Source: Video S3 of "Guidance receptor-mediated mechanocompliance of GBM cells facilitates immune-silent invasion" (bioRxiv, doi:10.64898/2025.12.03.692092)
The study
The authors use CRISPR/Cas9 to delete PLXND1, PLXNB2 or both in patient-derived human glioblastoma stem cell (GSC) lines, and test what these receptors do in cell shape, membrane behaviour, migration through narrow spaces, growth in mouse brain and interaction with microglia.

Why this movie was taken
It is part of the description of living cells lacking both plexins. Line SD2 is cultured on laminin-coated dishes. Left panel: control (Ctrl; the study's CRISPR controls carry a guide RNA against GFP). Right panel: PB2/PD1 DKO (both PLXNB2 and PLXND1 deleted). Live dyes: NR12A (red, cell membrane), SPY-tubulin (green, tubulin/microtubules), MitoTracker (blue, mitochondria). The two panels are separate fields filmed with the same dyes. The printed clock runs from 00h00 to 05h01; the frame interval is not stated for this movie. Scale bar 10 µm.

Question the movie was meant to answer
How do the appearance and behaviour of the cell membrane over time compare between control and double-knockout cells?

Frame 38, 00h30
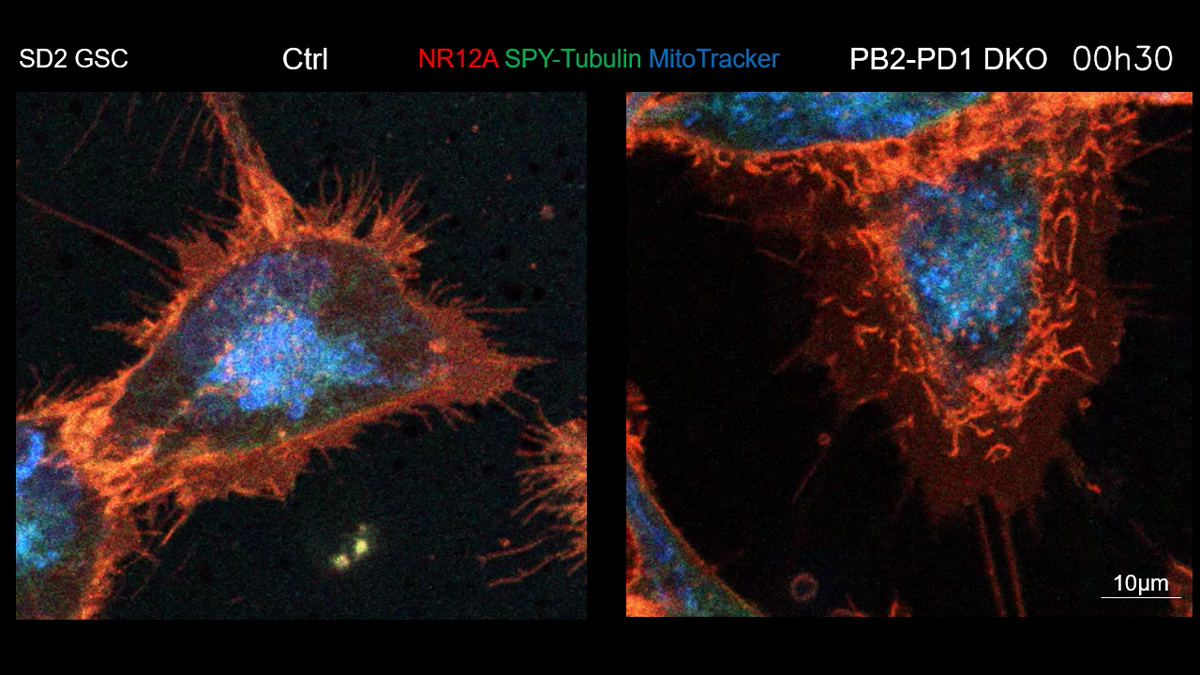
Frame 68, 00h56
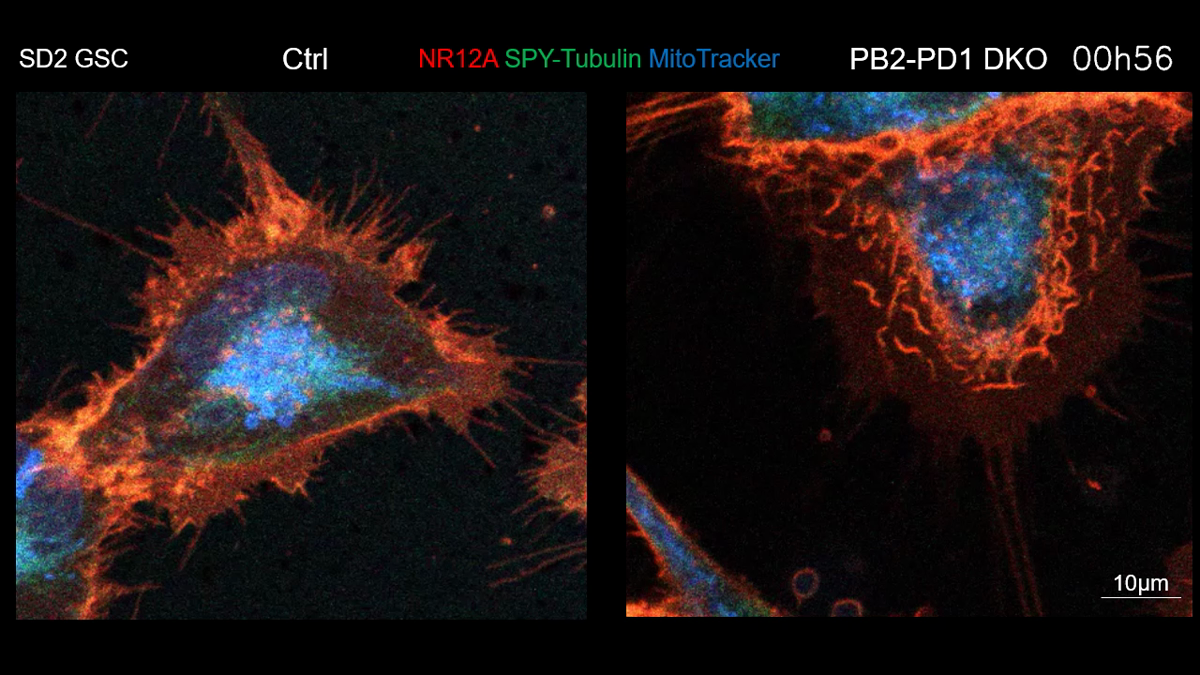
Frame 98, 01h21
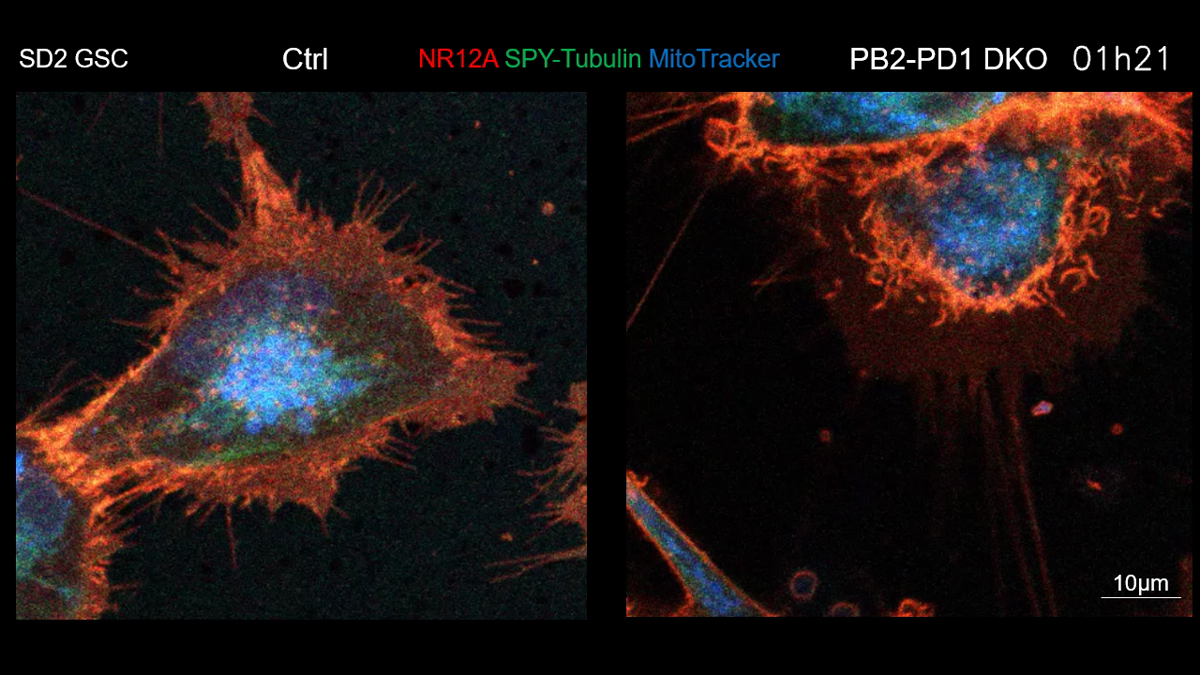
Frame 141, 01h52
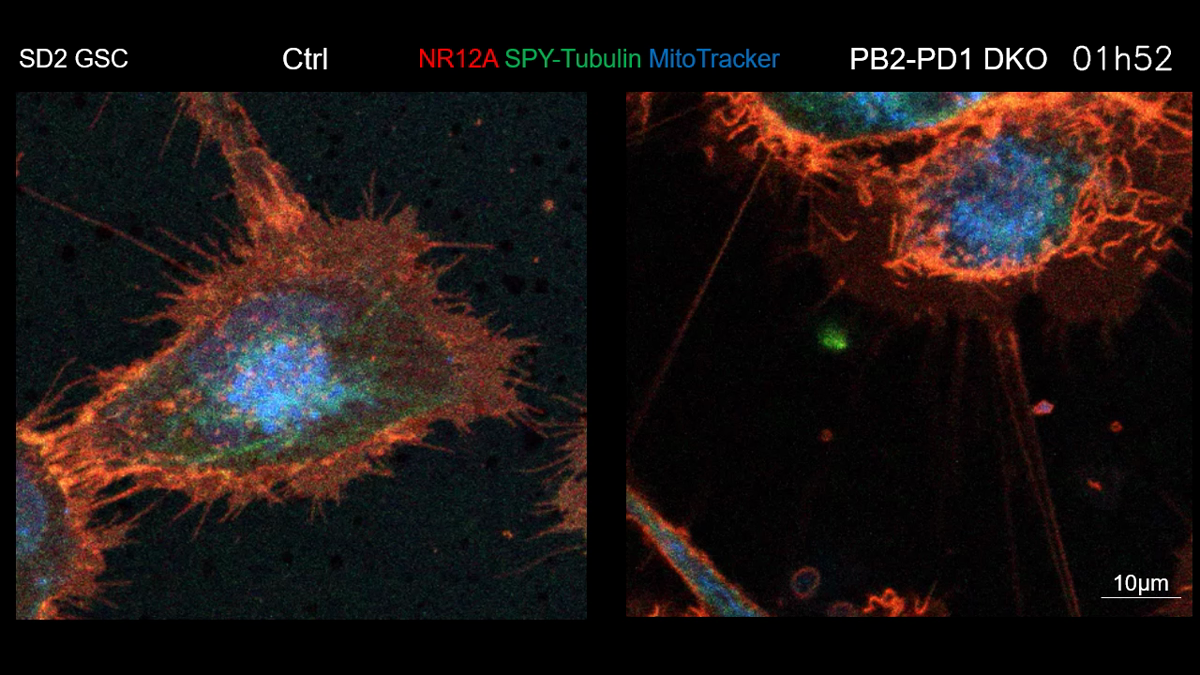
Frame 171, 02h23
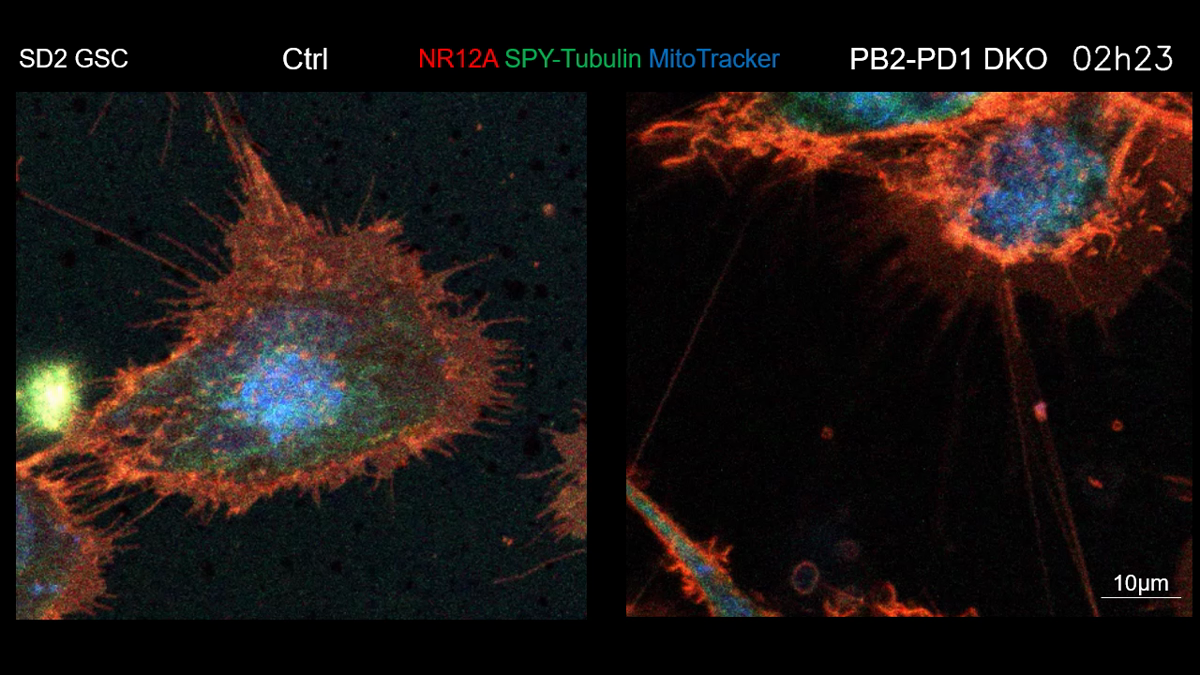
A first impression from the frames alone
Mutant folds switch from running alongside the body to a radial, branched network rooted at the body. Seen: at 00h51-00h56 many long flank folds run roughly parallel to the body border. By 01h42-01h57 long structures run outward from the body, with Y-like junctions and loops enclosing islands of flat lamella. By 02h23 only short curls remain. The earlier notes cover fold length and crowding but not orientation or branching. Inference: if these are folds, edge-parallel ones would fit radial compression or inward flow, and radial ones would fit compression around the rounding body. Active ruffles could also branch, and membrane tubules could form three-way junctions. Orientation may therefore report in-plane membrane stress and help separate buckling from ruffling. The five-minute clock steps prevent tracking of single structures.

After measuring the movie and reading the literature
Mutant cell's surface folds lose weak edge alignment
In one glioblastoma cell lacking two guidance receptors, surface folds that leaned weakly along the cell body drifted over about 100 minutes towards no clear direction, with no abrupt switch and no rise in branching; the drift is only borderline beyond chance and was seen in one cell.

What cannot be tested comes first. This movie has no actin label, no 3D view, one image per 5 minutes and one double-knockout cell large enough to measure. Cause and mechanism therefore stay open.

The cell carries many curved membrane folds on a flat lamella. The first reader saw them switch from running beside the body to a radial, branched network. Single images look as described: parallel folds near 00h51, outward forked folds at 01h52-02h02.

Measured over all images, the change is weak and gradual. Folds were scored from -1 (parallel to the body border) to +1 (radial) by code that passed synthetic tests. On the right flank the score rose from -0.17 at 30-62 minutes to +0.04 at 100-140 minutes, upward in all 27 settings. It was negative in 7 of 7 early images and 2 of 8 late ones, and averaged +0.11 after 140 minutes. The drift is borderline: allowing for slow fluctuation, p is 0.04-0.08. There is no step; folds still leaned parallel at 102 minutes. Object-based angles were also parallel at 112 minutes, and a whole-lamella measure against the cell edge barely changed over 0-140 minutes (rho 0.11).

Branching did not rise. Junctions were 6.1, 3.7 and 5.1 per 100 um of fold, and the most forks were at 51 minutes. The detector finds bright forks reliably but misses faint ones.

Fold patches matched poorly between images (0.48, against a background of 0.40), so single folds cannot be followed. Replacement and rapid deformation are both possible.

That fold direction reports compression is not supported. Early on the cell shortened vertically and widened, yet flank folds leaned weakly vertical, opposite to simple buckling. Bottom folds leaned horizontal, which does fit it. Local strain was not measured. My reading, inferred at about 60%, is ordinary short-lived dorsal ruffling in a lamella whose shape changes.

It did not repeat: 0 of 2 other movies showed it by eye, at lower magnification, and a second, clipped cell gave no support. The paper reports more ruffling and suggests low membrane tension; Fig. S7f shows this cell with two arrowed folds and no measurement. Rac1-driven ruffles are known to merge and branch (PMC8042924). What is left as new is a weak, borderline drift in fold direction in one cell.

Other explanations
1. Chance wander of a slowly varying, noisy measure, plus choice of striking frames (about 15%). For: autocorrelated p 0.04-0.08, large per-image errors, reversals at 102 and 148-153 min. Against: same sign in 27 of 27 settings, though these share the same images and are not independent.
2. Passive buckling under in-plane compression (about 15%). For: membrane is released as the cell shortens; folds abound. Against: from 31 to 61 min the cell shortened vertically (rear 31.4 to 24.8 um below centroid) and widened (36.2 to 41.8 um), predicting horizontal flank folds, but right-flank folds leaned weakly vertical (cos2 -0.16). The bottom folds did lean horizontal early at most times, which fits buckling behind the body. After 117 min the cell narrowed (45.6 to 39.6 um) while folds leaned horizontal, but it also shortened then, so that test is weak. Local strain and inward flow were not measured.
3. Folds align with body motion (about 5%). For: raw rho 0.52. Against: 0.08 after differencing.
4. Field or segmentation effect (about 5%). For: cell nears the right panel edge, left and bottom sectors empty later. Against: border normal hardly changed; centroid and right-flank edge references agree.
5. Membrane tubules, not folds: not testable with one membrane dye in one plane.

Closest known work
PMC8042924 (passages opened), nearest: Rac1-driven dorsal ruffles grow, merge and form complex branched geometries, with lamellipodial lift-offs and mergers. Same: micrometre-long sheet-like folds and Y junctions. Differs: optogenetic Rac1, fast 3D imaging, no plexin loss; passages read describe no parallel-to-radial change. Left as new: only a weak loss of border-parallel bias over time in one plexin-DKO cell.
PMC8355319 (passages opened): adjacent ruffles collide in macrophages, giving macropinosomes. Same: touching ruffles could look like junctions (inference). Differs: cell type and focus.
PMC11507850 (passages opened): review of linear, circular dorsal and tent-pole ruffles; no matching orientation result in passages read.
PMC7846610 (queried, a check: no match for ruffle, membrane tension, bleb or retract): Plexin-B2 in glioblastoma biomechanics.
PMC4807848 (abstract opening only): excess surface stored in bleb-like protrusions of rounded cells; different structures.

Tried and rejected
Angle values of checks were dropped: their code failed a synthetic test. Object end-to-end angles were set aside because branched pieces mix directions; they also gave right-flank values of -0.43 and -0.44 at 102 and 112 min, against a radial state. First sensitivity run returned NaN and was repeated. Border rotation rejected as cause. Increased branching and loops not found, with the detector checked on synthetic forks. Alignment with motion not upheld after differencing. Simple p value replaced by an autocorrelated null. Second DKO cell: edge-based S was negative in 24 of 24 images, weaker at some later times; centre-based S showed no trend; clipped by the field and contaminated at the panel edge. Whole-outline buckling compared with strain, poor fit on the flank.

